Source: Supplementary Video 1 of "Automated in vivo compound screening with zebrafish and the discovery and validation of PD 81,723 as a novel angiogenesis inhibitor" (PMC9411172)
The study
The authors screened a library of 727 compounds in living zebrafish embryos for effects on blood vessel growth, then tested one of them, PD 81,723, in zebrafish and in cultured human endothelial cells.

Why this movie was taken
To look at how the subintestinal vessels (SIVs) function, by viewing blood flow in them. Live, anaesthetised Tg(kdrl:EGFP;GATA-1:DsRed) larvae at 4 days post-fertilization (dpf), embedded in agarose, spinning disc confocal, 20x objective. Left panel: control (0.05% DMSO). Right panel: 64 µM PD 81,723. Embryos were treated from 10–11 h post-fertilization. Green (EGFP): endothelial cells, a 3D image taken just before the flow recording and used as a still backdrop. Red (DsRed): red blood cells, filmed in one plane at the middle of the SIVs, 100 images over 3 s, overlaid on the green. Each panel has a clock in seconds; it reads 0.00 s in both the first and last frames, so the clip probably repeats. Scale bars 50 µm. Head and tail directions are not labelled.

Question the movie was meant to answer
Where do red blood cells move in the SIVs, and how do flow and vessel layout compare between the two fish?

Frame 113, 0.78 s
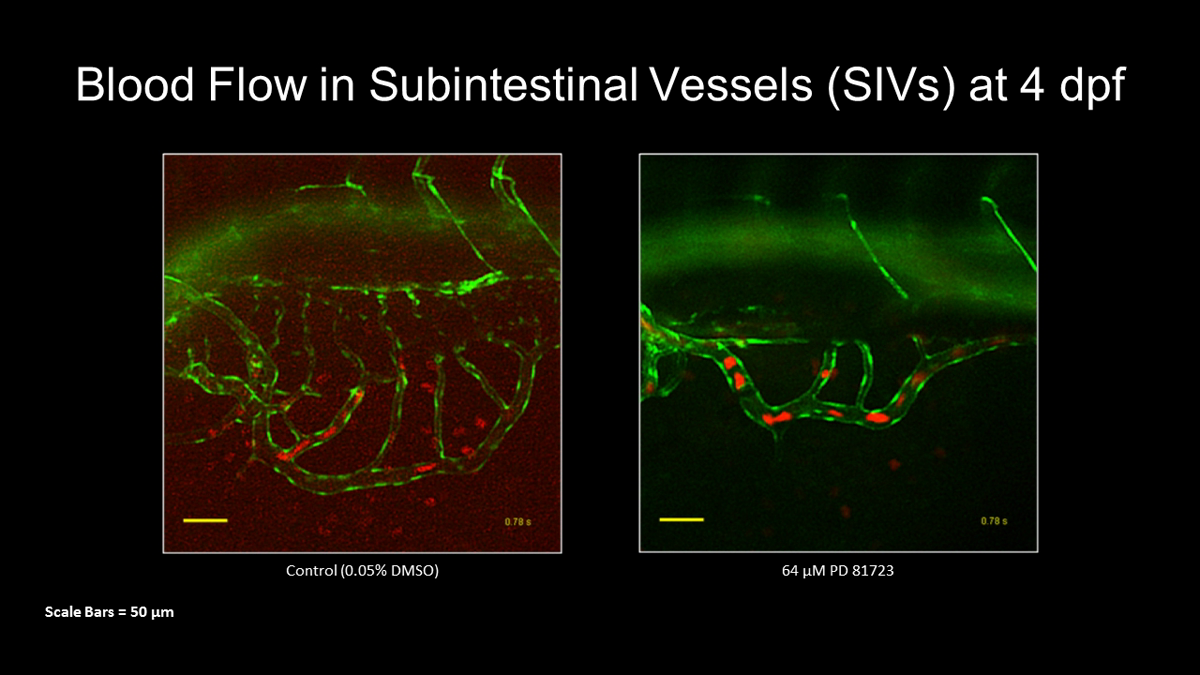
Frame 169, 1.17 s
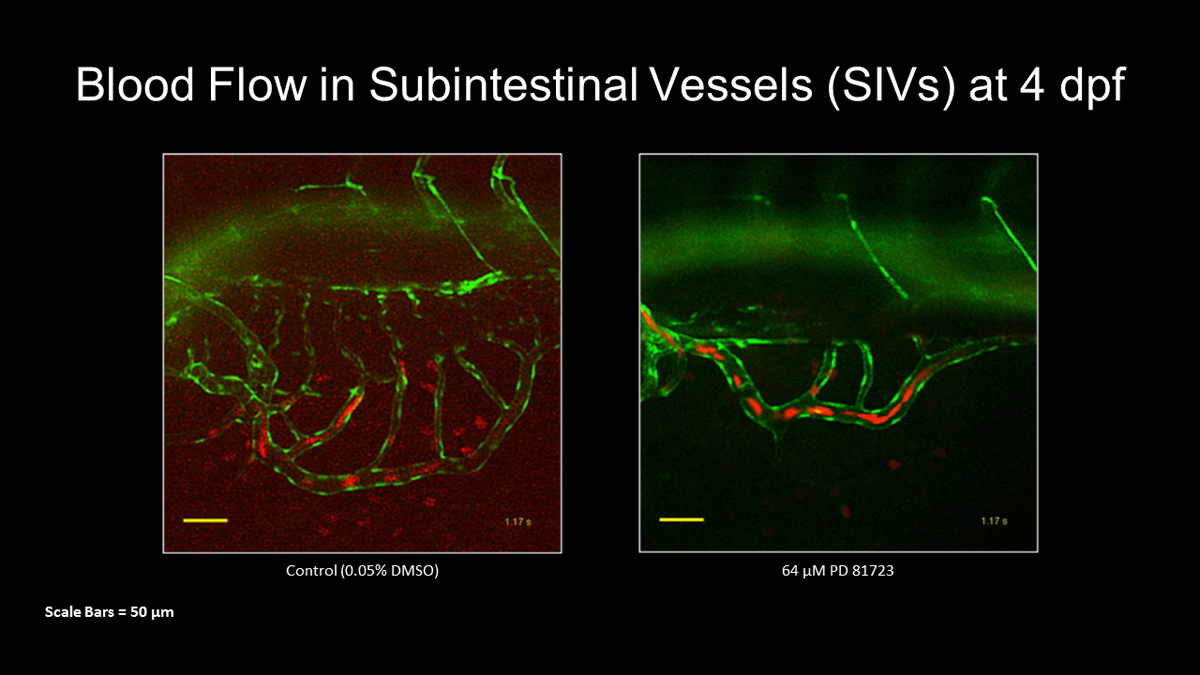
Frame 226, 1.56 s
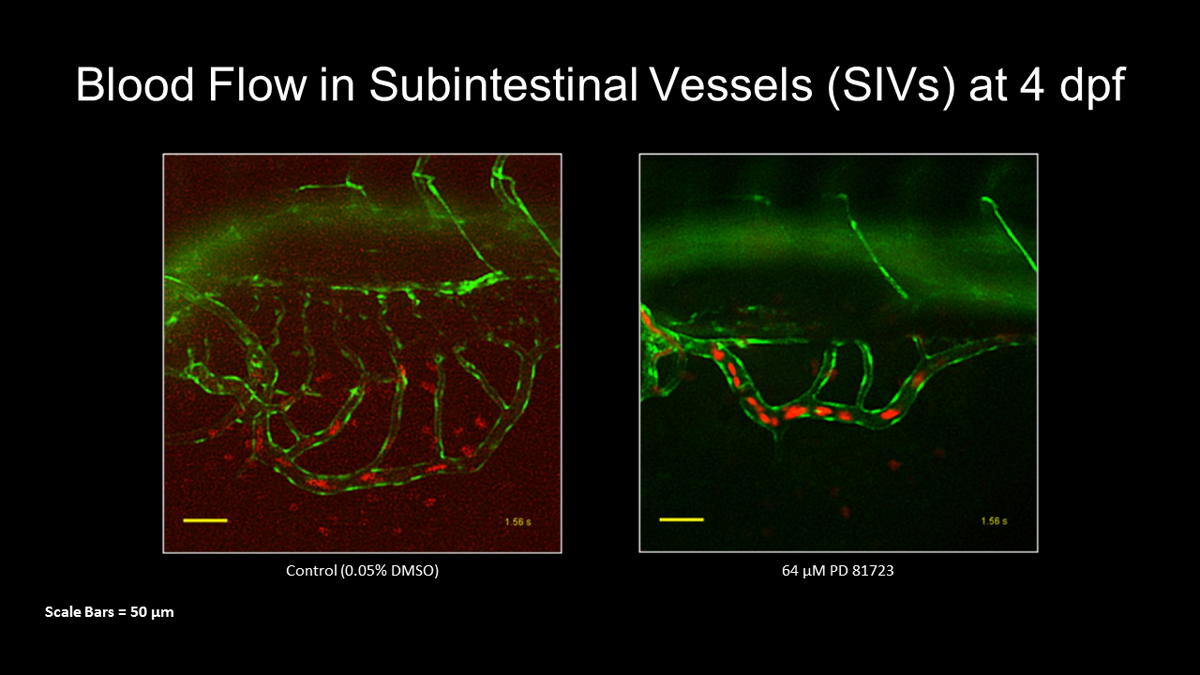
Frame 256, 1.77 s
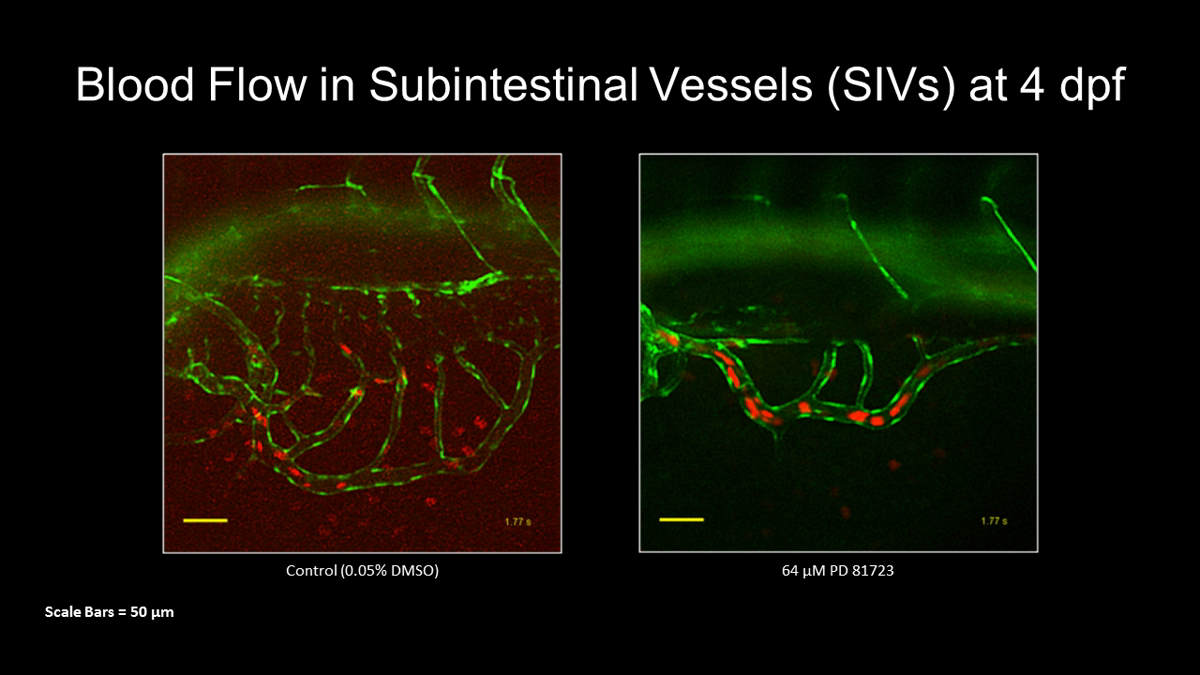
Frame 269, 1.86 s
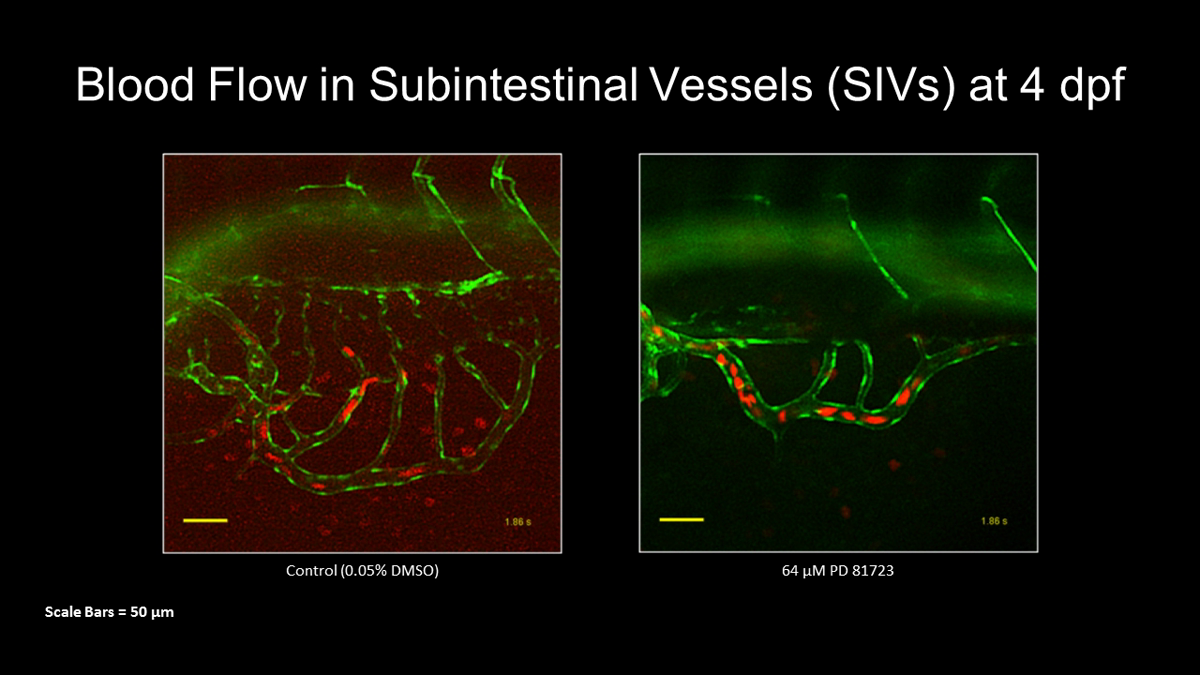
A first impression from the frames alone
A nearly stagnant side branch drains as a dense red-cell train passes below it. Seen: the cross-branch erythrocyte creeps for about 0.8 s, then moves down to the junction and joins the arcade (about 0.05, then nearly 0.1 mm/s in the notes) while a crowded train fills the arcade base upstream of that junction. Established: packed red cells raise the resistance of a narrow tube. Inference: the train briefly lowers pressure at the junction, or steers more flow through the side path, so passing clumps could intermittently flush near-stagnant branches. The second weak branch, beside the far limb, also releases slow cells near 2.58 s as another dense train enters. Two coincidences in one fish are suggestive only; a pulse or the narrowing pressure field near a junction could also speed the cell.

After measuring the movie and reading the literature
Slow side-branch cell speeds up before train arrives
In one drug-treated zebrafish larva, a single slow red blood cell in a narrow gut side vessel speeds up and joins the main vessel, but most of its speed-up comes before the dense train of red cells arrives, so the train did not start it.

Limits first. This is one cell in one branch of one fish over 3 s. Repeat cells, more fish and manipulated haematocrit cannot be tested here, and my test for heartbeat control did not reach significance.

In the treated larva, thin cross-branches hang above a busy arcade. A single erythrocyte sits in the left one when filming begins. The first reader saw it creep, then run down and join the arcade while crowded red cells filled the arcade below, and proposed that the train drew it out.

The motion is real. With repeated frames removed (100 true images), the cell averages 16 µm/s until 0.72 s, then 63-72 µm/s, against 3 µm/s for a stationary blob. The dense train is real too.

The order is wrong for the proposed trigger. The cell begins to accelerate at about 0.75 s, when occupancy between the branch junctions is at its 6th percentile. The train fills the upstream segment at 1.02 s; about 49 µm/s of the gain precedes that and about 22 µm/s follows. The stub by the far limb releases its faint cells at about 2.0 s, not 2.58 s. Over all three release onsets, occupancy is no higher than at random times, and adding it to a smooth trend explains almost nothing more. In the control, neither of two slow side-branch cells hurried when trains passed, though those tracks are noisy.

Some results lean the other way. The cell's final rise happens with the train present, and between-junction occupancy was above its median at two of three onsets. A weak late influence is not excluded.

What does drive the cell is not settled. The lumen narrows from 9.8 to 7.9 µm as it speeds up, but that leaves a 2.3-2.7-fold rise unexplained. Its speed fluctuates at roughly heart rate, yet random red noise imitates this 43-54% of the time; all three onsets share a part of the arcade's pulse (p = 0.03), but they were chosen after the fact. Taper, pulse and wall friction are therefore inferred candidates.

Downward drainage through these vessels is published (PMC4689221), as is red-cell resistance feedback in the zebrafish trunk (PMC5747476). The source paper describes flow only in words; its vessel figures show anatomy and staining, not flow. What remains new is one cell's speed trace. The plain reading is an ordinary slow tributary emptying into a vein.

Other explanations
1. Train lowers junction pressure or diverts flow (first reader). About 8% as the trigger; a late, weak contribution cannot be excluded. For: last speed rise at 1.08-1.2 s occurs with the train present; uncorrected correlation of log speed with upstream occupancy is 0.57, though 24% of shifted series do as well; between-junction occupancy was above median at 2 of 3 onsets (66th and 78th percentile; over the following images, 74th and 92nd). Against: 1 of 3 onsets, the finding's own cell, came at the 6th percentile; mean occupancy at the three onsets is no higher than random triples (53-99% of random triples are as high, four definitions); occupancy adds at most 0.026 R2 at any lag tested, five definitions, matched by 22-87% of shifts.
2. Heartbeat pulse sets the timing. About 20% as main cause. For: 3 of 3 onsets in the same part of the cycle. Against: surrogate test p = 0.43-0.54; earlier beats at 0.15 and 0.57 s did not release the cell.
3. Friction or wall contact in the upper segment, then freeing. About 14% as main cause. For: unexplained flux rise. Against: the blob beside it straddles the wall and looks extravascular; inference from appearance.
4. Tracking, duplicate-frame or focus artefact. About 3%. Against: isolated cell, duplicates removed, 3 µm/s static jitter.

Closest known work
Nearest: PMC4689221 (opened at passages). Same vessels; uniform dorsoventral artery-to-vein flow in interconnecting vessels at 3.5 dpf. Left as new: only the single-cell speed trace, one cell in one fish.
PMC5747476 (opened at passages): zebrafish trunk; red cells raise resistance and redistribute flow by pressure feedback. Same as the first reader's mechanism; differs in bed and topology.
PMC3419171 (opened at passages): midbrain loop segments with low, variable, often bidirectional flow before pruning. Differs: other bed; no clear reversal here.
PMC6750893 (opened at passages): red-cell-driven velocity fluctuations at diverging brain bifurcations; here the junction converges.
PMC4401649 (opened at passages): SIV cross-branches lose flow before pruning; no train coupling in passages read.
PMC10721208 (opened at passages): pulsatile flow model of zebrafish trunk.

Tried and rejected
Train as trigger: rejected for the followed cell on order. Heartbeat periodicity as demonstrated: withdrawn from my first version after surrogates gave p = 0.43-0.54; the sinusoid therefore cannot serve as a positive control for the regression. Antiphase of branch and arcade (about 120 degrees): dropped for the same reason. Taper alone by continuity: insufficient, residual 2.3-2.7-fold. Control side branch: no train effect in 2 of 2 noisy tracks. Stub release re-timed from 2.58 to about 2.0 s. No visible positive case of train coupling was available to calibrate against, so the negative rests mainly on event order.

